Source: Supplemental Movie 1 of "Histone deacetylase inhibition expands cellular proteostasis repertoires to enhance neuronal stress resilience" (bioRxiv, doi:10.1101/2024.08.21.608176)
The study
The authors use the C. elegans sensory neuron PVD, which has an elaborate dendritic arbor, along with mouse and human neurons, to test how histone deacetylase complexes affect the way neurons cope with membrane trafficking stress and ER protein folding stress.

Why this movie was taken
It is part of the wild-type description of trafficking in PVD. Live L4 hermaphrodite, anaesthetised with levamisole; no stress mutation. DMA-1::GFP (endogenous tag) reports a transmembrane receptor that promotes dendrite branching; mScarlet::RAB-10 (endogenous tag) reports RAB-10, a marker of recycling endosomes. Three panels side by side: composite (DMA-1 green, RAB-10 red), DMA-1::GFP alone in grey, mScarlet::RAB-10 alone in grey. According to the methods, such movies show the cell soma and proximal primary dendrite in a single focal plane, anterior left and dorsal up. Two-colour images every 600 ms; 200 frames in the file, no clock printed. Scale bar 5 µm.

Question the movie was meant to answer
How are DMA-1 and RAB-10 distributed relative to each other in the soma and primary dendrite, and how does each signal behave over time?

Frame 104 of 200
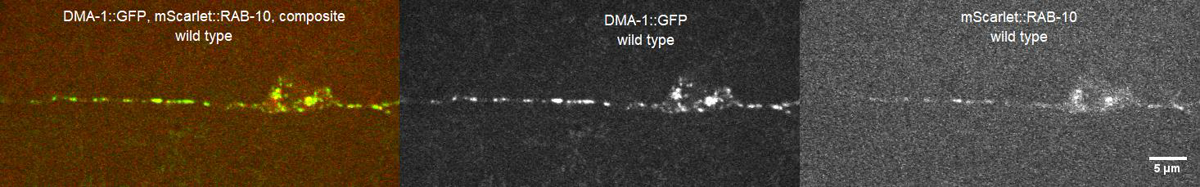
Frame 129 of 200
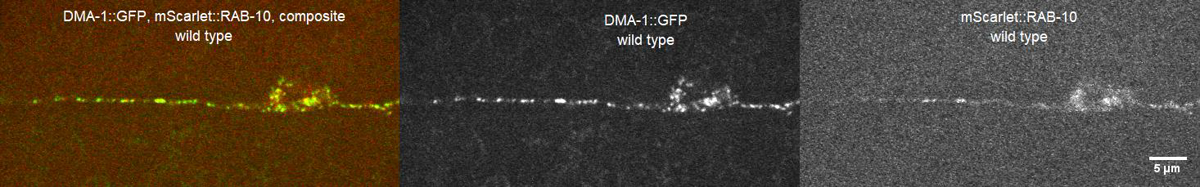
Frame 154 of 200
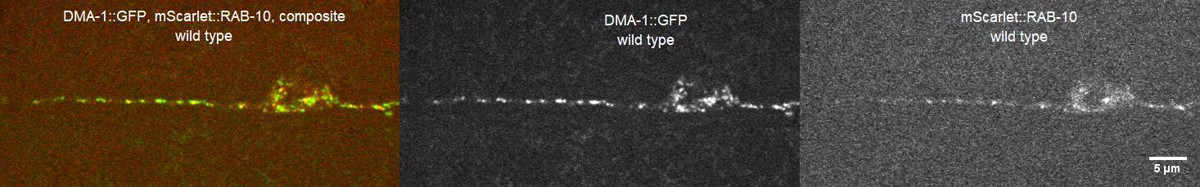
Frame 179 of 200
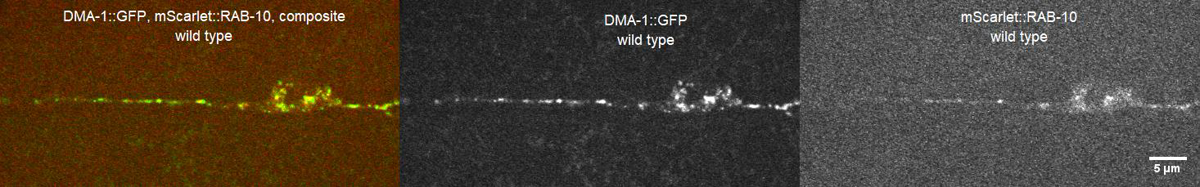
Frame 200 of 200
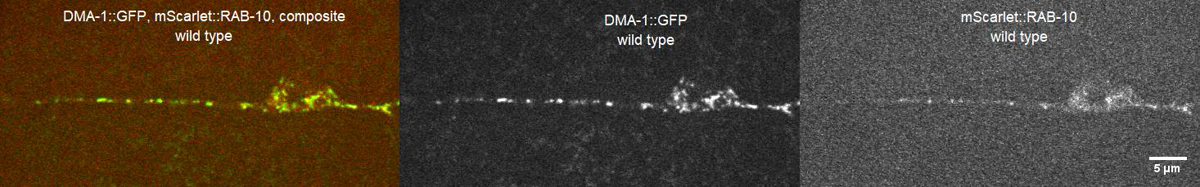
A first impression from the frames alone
DMA-1 and RAB-10 travel together through runs, long pauses and repeated reversals. Seen: the notes follow both markers through an inward run of about 4.3 µm, and then through an inward run, a pause of several seconds, an outward reversal and a second inward turn. The next station toward the soma stays still, so a shift of the whole worm does not explain it. Established: RAB-10 is needed for DMA-1 delivery, and anterior microtubules are mostly minus-end-out. Inference: the receptor probably rides in a RAB-10 compartment that can use both motor directions, so RAB-10 would mark a wandering sorting compartment rather than a one-way export carrier. Overlap at this resolution does not prove one shared membrane.

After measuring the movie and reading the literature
Branching receptor and RAB-10 reverse together once
In one worm sensory dendrite, one body bright for both the branching receptor DMA-1 and the endosome marker RAB-10 runs toward the cell body, pauses, backs away once and returns with both colours turning together, but only 9 of 16 moving DMA-1 spots had detectable RAB-10, so the partnership is real for some carriers and not shown for all.

What could not be tested comes first. One animal carries both labels, so the result is not replicated. Motors were not perturbed, and light microscopy cannot show one shared membrane. A count made as a check also narrowed the claim: of 16 directed DMA-1 runs, 9 had RAB-10 signal along their path beyond shifted controls, compared with 1 of 12 when red was moved in time. The other 7 had none detectable, though red is dim.

PVD builds its arbor with DMA-1, a branching receptor that depends on RAB-10 for delivery. The question was whether the two travel together and turn together. For one body they do. Tracked separately, both colours leave a bright station at frame 133, move toward the soma by 3.9 µm in 6 s, stop for about 8 s, move on another 2.2-2.4 µm, stop for about 9 s, back away by about 1.5 µm, stall for about 4 s and return by about 1.3 µm. Positions correlate at 0.992; the same tracker on earlier red frames gives 0.52 or less. Neighbouring green stations stay still, and the red/green ratio differs more than threefold between stations, so bleed-through is unlikely.

Three results count against a stronger reading. Red leads green by 0.4 frame, probably from exposure order, since RAB-11.1 and RAB-7 movies skew the same way. The body meets an existing station near frame 160, and about a third of the green stays behind when it backs off, so its identity through the reversal is likely, not proven. And 3 of 7 DMA-1 runs pass with RAB-11.1 and 2 of 7 with RAB-7, so these counts do not single out RAB-10. A second body agrees less well (r=0.77), and two faster events could not be tracked.

RAB-10 alone zig-zags in Supplemental Movie 5, read by eye.

The best explanation, for this carrier only, is a RAB-10 recycling endosome holding DMA-1 and moving both ways. Opposite motors are an inference: microtubules there are only mostly minus-end-out, and one motor changing track would look similar. 'Sorting compartment' is untested.

Most of this is known. The paper states that DMA-1 is in RAB-10 vesicles and cites this movie; Figs 1, 3 and S5 and the text searched show no kymograph or reversal. The nearest paper, Zou 2015, reports bidirectional RAB-10 vesicles in PVD dendrites, and strong colocalisation is published. What is left is one clear example of cargo and marker sharing each stop and turn.

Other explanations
(1) Two separate organelles tethered or in convoy: not excluded by optics, but they must share every pause and turn; about 9%. (2) GFP bleed-through: against it, the 0.24-0.87 ratio spread, moving DMA-1 runs without red, and reversals with RAB-10 alone; about 2%. (3) Worm movement or focus: neighbours still; under 2%. (4) Chance superposition or a tracker artefact: shifted-path, time-shift and tracker controls all fail to reproduce it; about 2%. (5) Identity swap or split at the x~208 station after frame 160: about 25% for the reversal part; the colours would still move together. (6) Sorting compartment versus transport carrier: cannot be decided; no fusion or sorting is seen. (7) One motor switching between microtubules of mixed polarity rather than opposite motors: open. (8) A mixed endosome also positive for RAB-11.1: open; not labelled in this animal.

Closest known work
Nearest: PMC4578882 (Zou 2015; passages read): time-lapse of GFP::RAB-10 vesicles moving bidirectionally in PVD dendrites, single plane, 0.8 s frames. Same neuron and marker; no simultaneous DMA-1. PMC13246438 (Nat Neurosci 2026; passages read): high DMA-1/mScarlet::RAB-10 colocalisation in soma and dendrites, puncta judged recycling endosomes; no co-transport in the passages read. Left as new: one example of both labels sharing each run, pause and turn, and the count of 9 of 16 runs. PMC4669152 (Taylor 2015; passages read): anterior microtubules mostly minus-end-out; model that RAB-10 balances kinesin-1 and dynein to distribute DMA-1. PMC9433327 (Eichel 2022; passages read): DMA-1 puncta vesicular; in the axon initial segment they overlap RAB-7, not RAB-10. PMC10662051 (Nat Commun 2023; abstract only, not opened): dynein plus kinesin-3 suffices for runs, pauses and reversals.

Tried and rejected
Worm movement or focus; bleed-through; tracker artefact (run on red from earlier times). RAB-10 ahead of DMA-1 as biology: more simply exposure order. 'DMA-1 travels with RAB-10' as a general rule: rejected, 9 of 16. Exclusive link to RAB-10: rejected, RAB-11.1 3 of 7. Separate tracks of a second body (x~160, frames 1-58) agree less well (r=0.77). Two faster events failed: the tracker stayed on the bright station for the exit near frame 75 (r=0.72, no movement followed), and went to a different red station for the inward run at 80-100 (median gap 1.27 µm, r=0.63); not used as support. Automatic track of the movie 5 zig-zag stayed on its station.

